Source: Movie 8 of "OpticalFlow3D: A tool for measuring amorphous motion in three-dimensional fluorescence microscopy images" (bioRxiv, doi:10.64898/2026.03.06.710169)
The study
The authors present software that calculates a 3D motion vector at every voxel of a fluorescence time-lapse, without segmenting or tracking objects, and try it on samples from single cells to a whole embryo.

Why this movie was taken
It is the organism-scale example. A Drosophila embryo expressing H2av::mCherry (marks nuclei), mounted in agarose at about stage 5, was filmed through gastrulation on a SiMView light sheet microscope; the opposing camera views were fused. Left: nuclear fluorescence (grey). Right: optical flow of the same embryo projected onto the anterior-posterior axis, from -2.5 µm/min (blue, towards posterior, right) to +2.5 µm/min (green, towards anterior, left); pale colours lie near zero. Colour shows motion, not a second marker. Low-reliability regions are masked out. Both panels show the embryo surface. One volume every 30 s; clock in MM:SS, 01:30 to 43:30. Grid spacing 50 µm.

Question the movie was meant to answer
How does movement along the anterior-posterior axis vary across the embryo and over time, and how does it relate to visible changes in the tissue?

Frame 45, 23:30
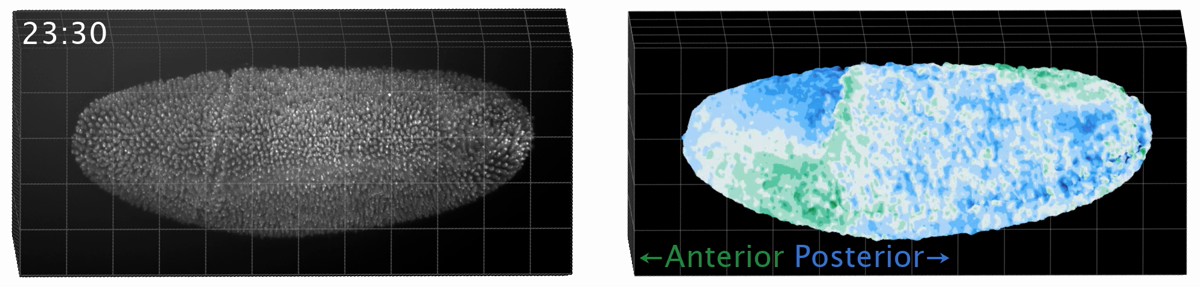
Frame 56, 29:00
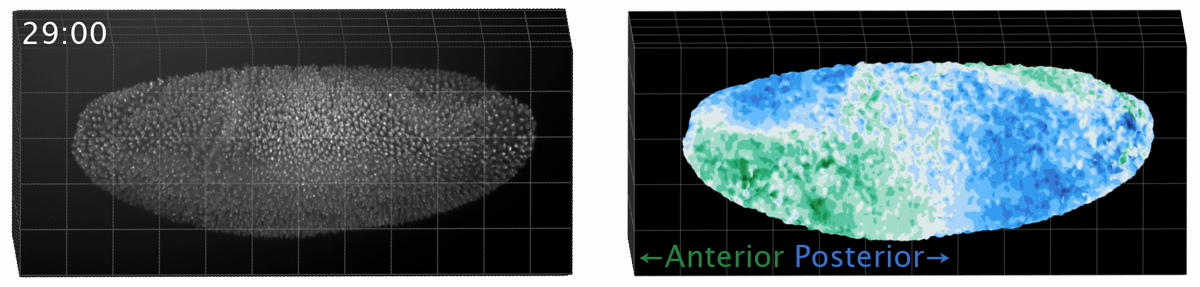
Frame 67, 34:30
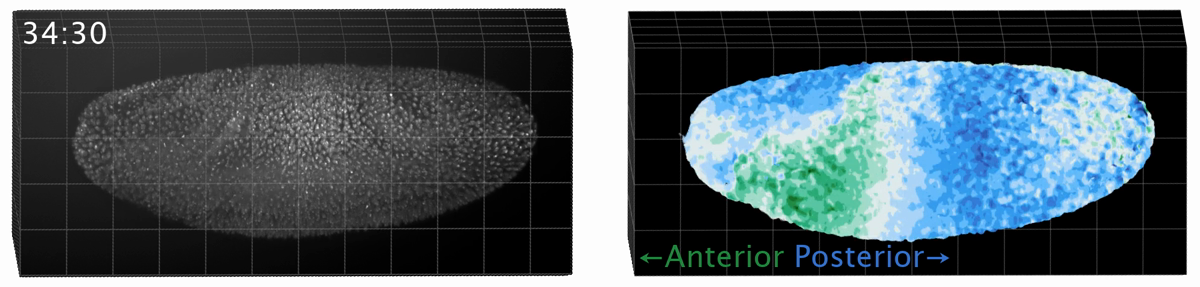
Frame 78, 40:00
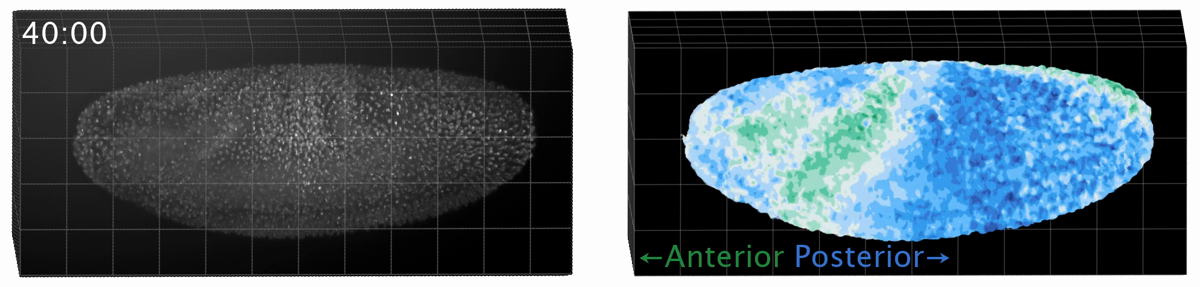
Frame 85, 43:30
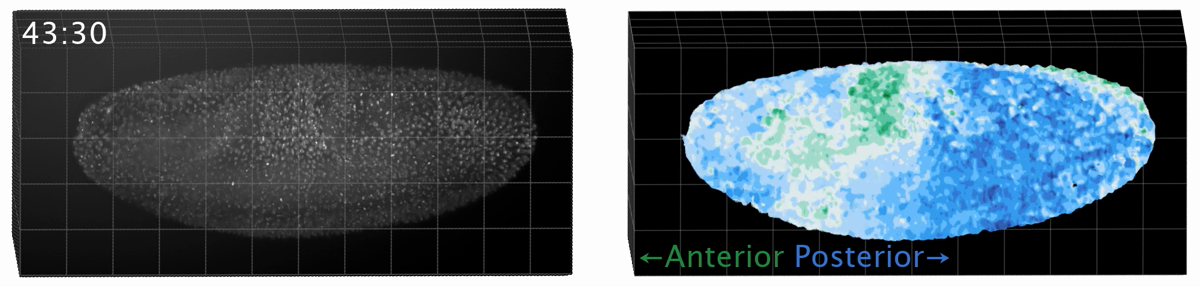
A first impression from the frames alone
The origin of germband divergence migrates forward ventrally and extension becomes one-sided. Seen: at 27:30-29:00 the ventral divergence border lies just behind mid-embryo. By 34:30 it is ahead of mid-embryo, and by about 40:00 it lies roughly a third of the way back, tilted with the anteriorward band, before ventral forward motion disappears. Tissue that first moved toward the head therefore later gives way to tissue moving to the tail. Inference: the head may become stiffer or fuller and stop accepting tissue, or the posterior midgut pull may reach farther forward. A fixed central source of extension would not predict this.

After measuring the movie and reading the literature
Headward half of belly tissue stretching slows early
In this one fly embryo, belly tissue first spreads toward both head and tail, but after about 32 minutes on the movie clock the headward stream shrinks and slows strongly while the tailward stream continues and speeds up farther back, so the dividing line slides forward (far in the colour map, only slightly when nuclei are followed).

First, what is missing: this is one wild-type embryo, and no mutant, replicate, mitosis map or 3D track was available or made. Cause is untested.

During germband extension the ventral trunk lengthens, so tissue parts along a line: ahead of it cells move toward the head, behind it toward the tail. The reader claimed that this line migrates forward and extension becomes one-sided.

In the authors' colour map it does. The ventral zero line stays at 53-54% of egg length until 31:30, then falls to 43% at 34:30 and 32-35% after 40 min. Mid-lateral tissue is steady after 29 min and dorsal tissue shifts slightly backward. The outline moves little, and subtracting the mean surface velocity leaves a shift of 57-59 to 41%. The headward patch also closes from the front, from 3-54% at 31:30 to 26-32% at 43:30.

The raw nuclei support a weaker version. Of 50 ventral tracks starting at 20-46%, 20 stopped, 5 reversed and 25 met neither test, although median headward speed fell in every class, for example 2.4 to 0.4 um/min at 30-36%. Reversal was consistent only at 46-50%: 5 of 5, or 5 of 7 after background subtraction. Nuclei at 60-70% accelerated from 2.4 to 5.0 um/min tailward. The neutral point advances about 5-8% of egg length, not 20%. Block matching shows the advance in the two most ventral rows, followed by a partial rebound, and none in a row slightly higher. The colour map has an early posterior bias and only moderate agreement with raw motion. So the headward arm weakens, but a broad reversal of tissue is not supported.

The best reading is decay of the headward arm of the ventral saddle with a persisting, stronger tailward arm. Added tailward velocity across the ventral trunk fits posterior pull; closure from the head, near the published time of head mitoses, fits head expansion. Both remain inference.

Fig. 6 of the source shows only 26:30, and the text passages read do not discuss this. The nearest paper, PMC9940909, describes the same four-vortex flow as nearly unchanged to 22 min after furrow initiation; PMC12791008 calls it quasi-stationary. A model predicts ventral anterior backflow that fades under midgut contraction (PMC5386319), and recent work documents head expansion against the trunk (PMC12527943, PMC12527948). What is left as new is a modest, unreplicated time course of the weakening headward arm, and a caution that zero lines in shallow flow fields travel farther than the tissue's own behaviour warrants.

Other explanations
1. Whole-embryo drift or rotation. Against: small outline shift, velocity change differing by dorsal-ventral band and AP position, shift surviving mean subtraction. A small roll or pitch is not excluded. 7%.
2. Optical-flow bias inflates the migration. For: posterior bias; map positive at 40-45%EL where tracked nuclei are near rest or still headward; raw row 190 unshifted. Does not explain nuclei slowing. 85% that it inflates distance.
3. Static background or tracker error makes late nuclei look stopped. Against: background subtraction gives similar medians (36-42%EL is more headward, -0.7), and the tracker reads 4.8-5.0 um/min at 60-70%. For: tracks not hand-checked, contrast fading. 12%.
4. Head stiffening or filling alone. For: front edge closes. Against: speed at 60-70%EL also doubles. 15% as sole cause.
5. Posterior midgut pull alone. For: tailward gain across the ventral trunk; a model predicts ventral anterior backflow fading under strong pull (PMC5386319). Against: closure also starts at the head. 20% as sole cause.
6. End of extension. Against: nuclei at 60-70%EL stay fast to 43:30. 5%.

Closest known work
All opened as passages, not in full; figures not seen.
PMC9940909 (nearest): four vortices and two fixed points persist from 7 to 22 min after furrow initiation; 'vortices shifted only slightly'. Same flow, opposite emphasis. Left as new: a time course of the weakening headward ventral arm, starting near the end of that window (timing inferred), in one embryo.
PMC5843464: four vortices, dorsal and ventral saddles. Same neutral point; no saddle drift in the passages read.
PMC12791008: extension is a quasi-stationary flow module, correlation about 0.94 by vorticity. Speaks against a large pattern change; may be insensitive to weak anterior vortices (inference).
PMC5386319: simulated ventral anterior backflow fades as midgut contraction grows. Closest mechanism; a model whose authors say such backflows are not observed.
PMC12527943: head mitoses drive posterior-ward head flow; trunk flow diverges along AP. No zero-line history in passages read.
PMC12527948: head mitoses and germband compress the head-trunk boundary; mitotic timing.
PMC4636290: posterior endoderm pull, falling anteriorly.

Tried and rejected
First embryo mask clipped the ventral edge, redone. Block matching at 1.5 min saturated for fast tissue, repeated at 0.5 and 1 min. Rigid drift tested and rejected as main cause. The claim that a broad ventral region reverses was rejected (5 of 50 tracks at 20-46%EL). My own earlier wording, that the headward nuclei essentially park, was narrowed: 20 of 50 stopped. Movie 9 is not replication. Searches found no title or abstract describing this shift.

